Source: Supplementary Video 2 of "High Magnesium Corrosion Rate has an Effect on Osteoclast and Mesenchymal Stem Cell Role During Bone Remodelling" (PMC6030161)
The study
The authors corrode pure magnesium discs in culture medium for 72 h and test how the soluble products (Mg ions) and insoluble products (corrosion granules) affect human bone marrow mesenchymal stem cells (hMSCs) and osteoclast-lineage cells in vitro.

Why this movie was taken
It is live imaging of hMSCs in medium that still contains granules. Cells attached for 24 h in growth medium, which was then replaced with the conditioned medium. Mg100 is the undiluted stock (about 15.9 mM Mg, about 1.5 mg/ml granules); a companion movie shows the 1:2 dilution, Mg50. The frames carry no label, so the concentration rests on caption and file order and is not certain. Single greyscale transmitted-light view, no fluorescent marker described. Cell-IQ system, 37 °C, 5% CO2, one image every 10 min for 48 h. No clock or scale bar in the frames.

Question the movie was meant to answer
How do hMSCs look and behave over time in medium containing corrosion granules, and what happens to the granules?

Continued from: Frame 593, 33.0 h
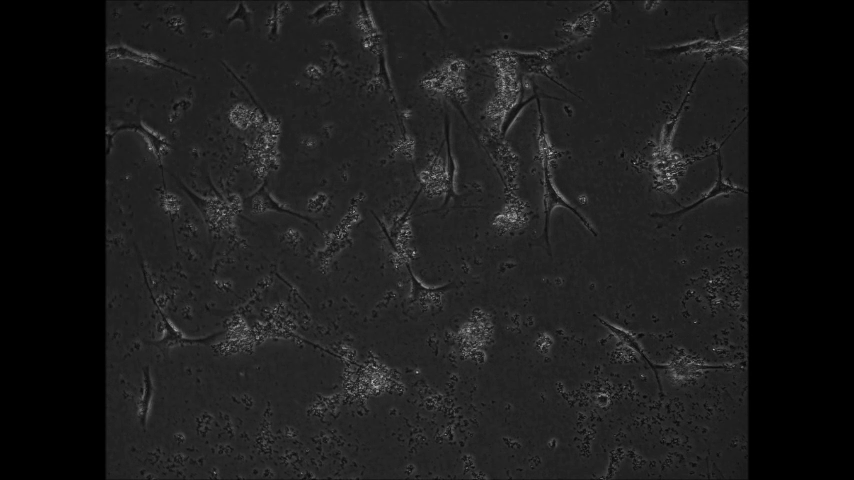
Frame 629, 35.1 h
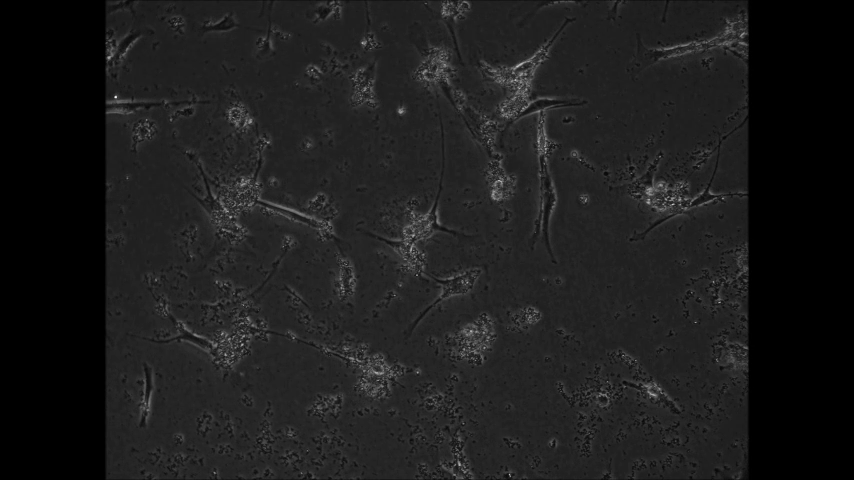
The stromal cells now show towing quite directly: their granules shift as processes stretch or shorten. Near the centre, a nearly bare cell crawls away from the upper clump, its rear process thinning to a thread while its front broadens and forks. The loaded clump beside it moves the same way and joins the next one by 34.7-35.1 h. Above and to its left, a long strand instead shortens: between 34.0 and 34.7 h its distal clump is drawn back to the body, as expected if actomyosin tension overcame its far attachment.

The smooth-edged cell from the broken V crawls on and has picked up granules by 35.1 h. At lower right, contact fails by 34.4 h and the patch moves to the field edge, strengthening the case that it contains a cell. Below the centre, the large clump stays inactive, but a small neighbour creeps toward it, probably cell-driven.

Paired bright rings on a loaded strand right of the centre, clearest at 33.7-34.4 h, could be blebs, vacuoles or rounded cells; division is unproven. Uptake remains unresolved.

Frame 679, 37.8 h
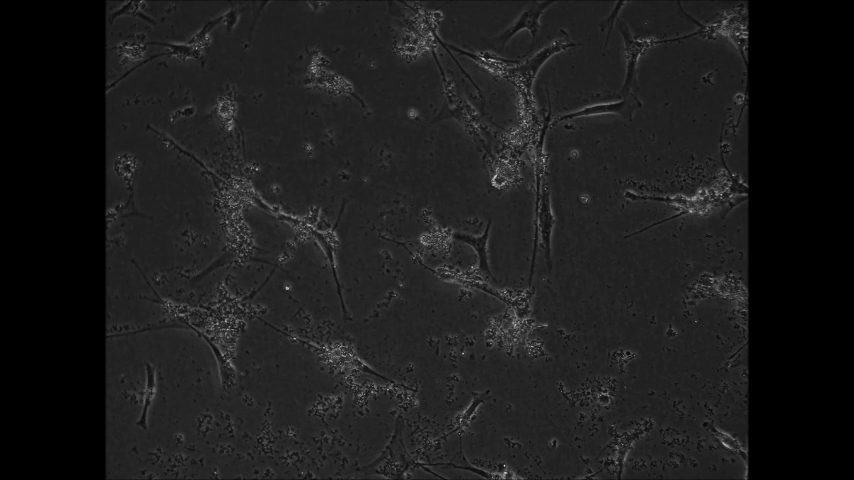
The stromal cells now show directly that a contracting cell can move a granule load, and a clump I called inactive is on the move. Near the centre, the nearly bare cell withdraws its long upward process by 36.0 h, then crawls sideways behind a broad, forked front, drawing its rear into a thin tether by 37.4 h. By 37.8 h that tether has shortened and the loaded clump has shifted toward the front, which stayed nearly still, as expected if front adhesions held while actomyosin pulled in the rear.

Below, the cell from the broken V reaches the large clump by about 37.4 h. The clump then shifts toward it and absorbs its small neighbour. Capture of shed granules fits best, though a cell inside may have revived.

At upper right, a descending process meets the bare spindle, while at lower right the spindle crawls away from a stationary ringed patch. Nearly bare cells also spread at the lower edge, so motility persists. Uptake remains unresolved.

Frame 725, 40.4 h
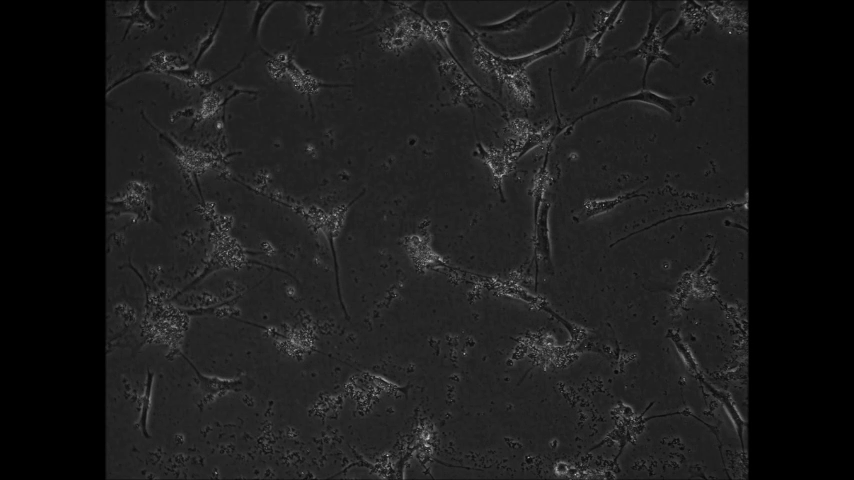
The stromal cells are now dispersing: shared, granule-laden mounds pull apart into cells that each leave with part of the load. At left, the mound divides by 40.0 h into loaded bodies linked by thin strands, and the column at upper centre parts between 39.1 and 40.0 h, its lower body sending out dark processes. Opposing traction that overcomes cell-cell and granule contacts would explain this.

Near the centre, the bare cell closes onto the loaded strand, re-forks at 39.1 h, then lies along it and can no longer be told apart by 40.4 h. The strand pushes past the large clump, which shifts the same way. This fits towing, but a thin process at its edge keeps a cell inside possible.

Below, the loaded body retracts, leaving a spindle among granules, so that strand held two cells. At lower right, the ringed patch now bears long processes, so it probably contains or has been joined by a living cell. No division is resolved, and uptake remains open.

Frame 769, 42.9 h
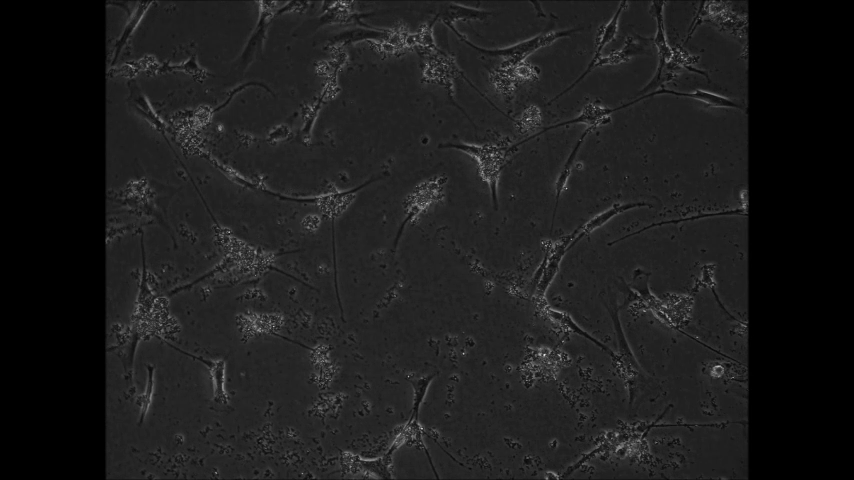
The stromal cells keep crawling, and two now give the strongest signs yet of division, so they probably can still proliferate amid the granules. In the strand right of centre, a cell body rounds into a bright ring by 41.2 h, becomes two adjoining rings by 41.6 h and has re-spread by 42.0 h. A spindle then stretches upward and lies apart by 42.9 h, probably one daughter. Mitotic rounding and cytokinesis fit this sequence and pace; without visible chromosomes, blebbing or overlapping cells remain possible.

At lower right the sequence is clearer because the cell is nearly bare and isolated. The spindle rounds into a smooth, bright ring between 42.1 and 42.2 h, stays round until about 42.5 h, and is pinched into two lobes by 42.7 h, as in cytokinesis. By 42.9 h one small ring remains beside a dimmer part, perhaps a daughter already flattening.

Near the centre, the loaded strand thins and breaks by 41.6 h. Its upper body recoils, then extends a new tail, leaving scattered granules along the old track, so part of the load was external. The large clump stays behind as its neighbour moves off, favouring shed granules or an inactive cell. Uptake remains unresolved.

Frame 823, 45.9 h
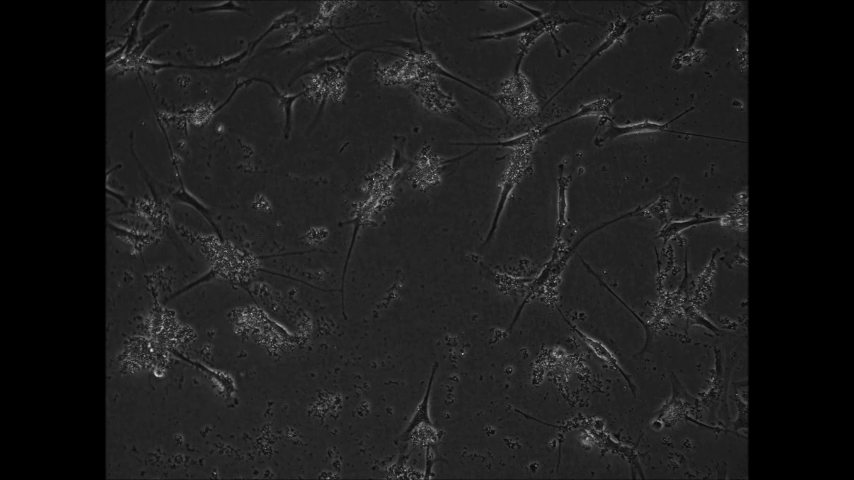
The stromal cells are still contracting hard and regrouping late in the second day, so prolonged granule contact has not visibly stopped adhesion or traction. Left of centre, the long loaded strand loses its link to the left mound by 43.9 h and gathers into a compact body by 44.4 h, as expected when a tensed cell recoils. Its lower tail stays anchored while it extends a broad, forked front toward a neighbour by 45.9 h. That neighbour withdraws its own tail as it touches the star-shaped cell by about 44.4 h, then the contact parts.

At lower right, the pinched cell finishes what looks like division. One part flattens and extends by 43.1 h beside the remaining small ring, which flattens in turn by 43.4 h. A broad body and an elongated one then lie together and draw apart by about 44.5 h, most simply two daughters, although a neighbour's process overlaps them. At lower left, a nearly bare spindle shortens by 43.9 h and is a compact ring beside the mound by about 45 h, either weakly attached or entering division.

The probable daughter right of centre rejoins the lower strand by 44.9 h. Two linked clumps at lower left merge, while the large clump stays put. Uptake remains unresolved.

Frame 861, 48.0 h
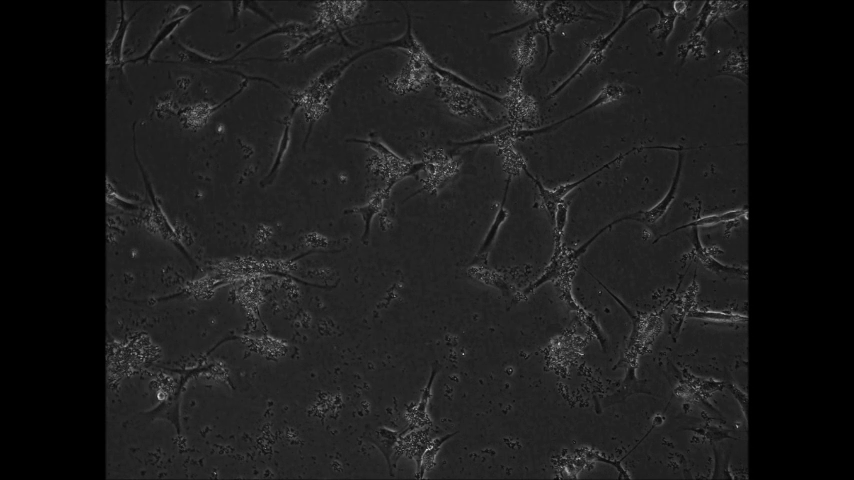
The stromal cells end the recording joined in a tensed network, still crawling and probably still dividing among granules that they keep moving about. At right, the nearly bare spindle swings down to the strand's upper arm by 46.6 h. A loaded cell below sends up a process that meets the spindle's long tail by 47.3 h, and by 48.0 h these contacts enclose a loop of cleared surface.

At the right margin, a spread cell rounds into a bright ring by 47.2-47.3 h, becomes two adjoining rings by 47.7 h and elongated spindle-like bodies by 48.0 h, again fitting mitotic rounding and cytokinesis. The spindle near the large clump rounds by 46.3 h, is pinched into two unequal parts by 46.7 h, and both parts elongate in line by 47.2 h as the upper one meets the strand. That also fits division, but less securely, since the parts never separate and blebbing could look similar.

The left mound loses its lower link, flattens and draws the clump beneath toward it. The lower-left bright body persists for hours without dividing, making ordinary mitosis there unlikely. Sparse carpet remains where few cells passed. Uptake stays unproven.

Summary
The stromal cells turned an almost continuous bed of granules into islands, then carried those islands around. In the first 2 h, loose rafts shifted abruptly, probably moved by flow or gas, and no cell was certain. Lasting islands had compacted by 3.7 h. From about 5-8 h, dark processes and crawling, loaded bodies showed that cells were driving much of the clearing around them. Bare surface rose from about 3% of the field at 4 h to about 39% at 10 h, then changed little (about 46% at 48 h). Granules probably stick to the cell surface or its matrix, and actomyosin tension between adhesions pulls them in; the markers to show this directly were not used. From 14 h on, cells cycled through stretching, recoil and re-spreading, mostly rearranging granules already gathered. One broken strand recoiled near 29.5 h and its cell extended again by 30.5 h, so it survived. At 37.4-37.8 h a load shifted as a tether shortened. Shared mounds dispersed around 40 h, four division-like sequences followed (41-42, 42-44, 46-47 and 47-48 h), and the cells ended as a tensed, partly connected network.

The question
The movie answers this partly. On behaviour it is clear: many hMSCs stay attached, elongated and motile for 48 h, with cells visible at 23.0, 35.1 and 48.0 h that the carpet hid at 0.0 h. On granules, cells gather, tow and sometimes leave them (3.7-7.9, 37.4-37.8 and 41.6-42.9 h). The evidence on dissolution is mixed. Between 4 and 10 h the carpet also thinned at upper left, where no cell was resolved, so hidden cells, washing away or dissolution may have added to transport. From about 12 h, undisturbed granule patches kept their place and pattern for many hours, which argues against rapid dissolution later. Uptake is unproven, because attached and engulfed granules look alike here. Without a starting cell count, a granule-free control or a viability dye, the movie cannot measure survival or toxicity, and the concentration remains uncertain.

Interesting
1. Neighbouring cells carry very different loads: at 35.1 h, smooth spindles lie beside granule-packed cells. This could reflect cell state, local supply or shedding. I am confident of the difference in visible load, not its cause. Track single cells with labelled membranes and granules, using confocal sections to separate surface load from uptake.

2. More bare, spread cells are visible at 48.0 h than at 23.0 h. They could have divided, migrated in or emerged from mounds. Emergence is well supported; division is likely, from four sequences of rounding and splitting after 41 h, the clearest in an isolated, nearly bare cell at 42.2-42.7 h. Follow a histone reporter and EdU, with wider-field tracking.

3. Granule clumps often sit where processes end or cells meet, and towing follows them. Granules may act as movable anchors that draw cells into a network, or cells may simply converge on debris. I hold this weakly. Compare inert particles of matched size and filtered Mg medium, inhibit myosin II with blebbistatin, and measure traction forces.

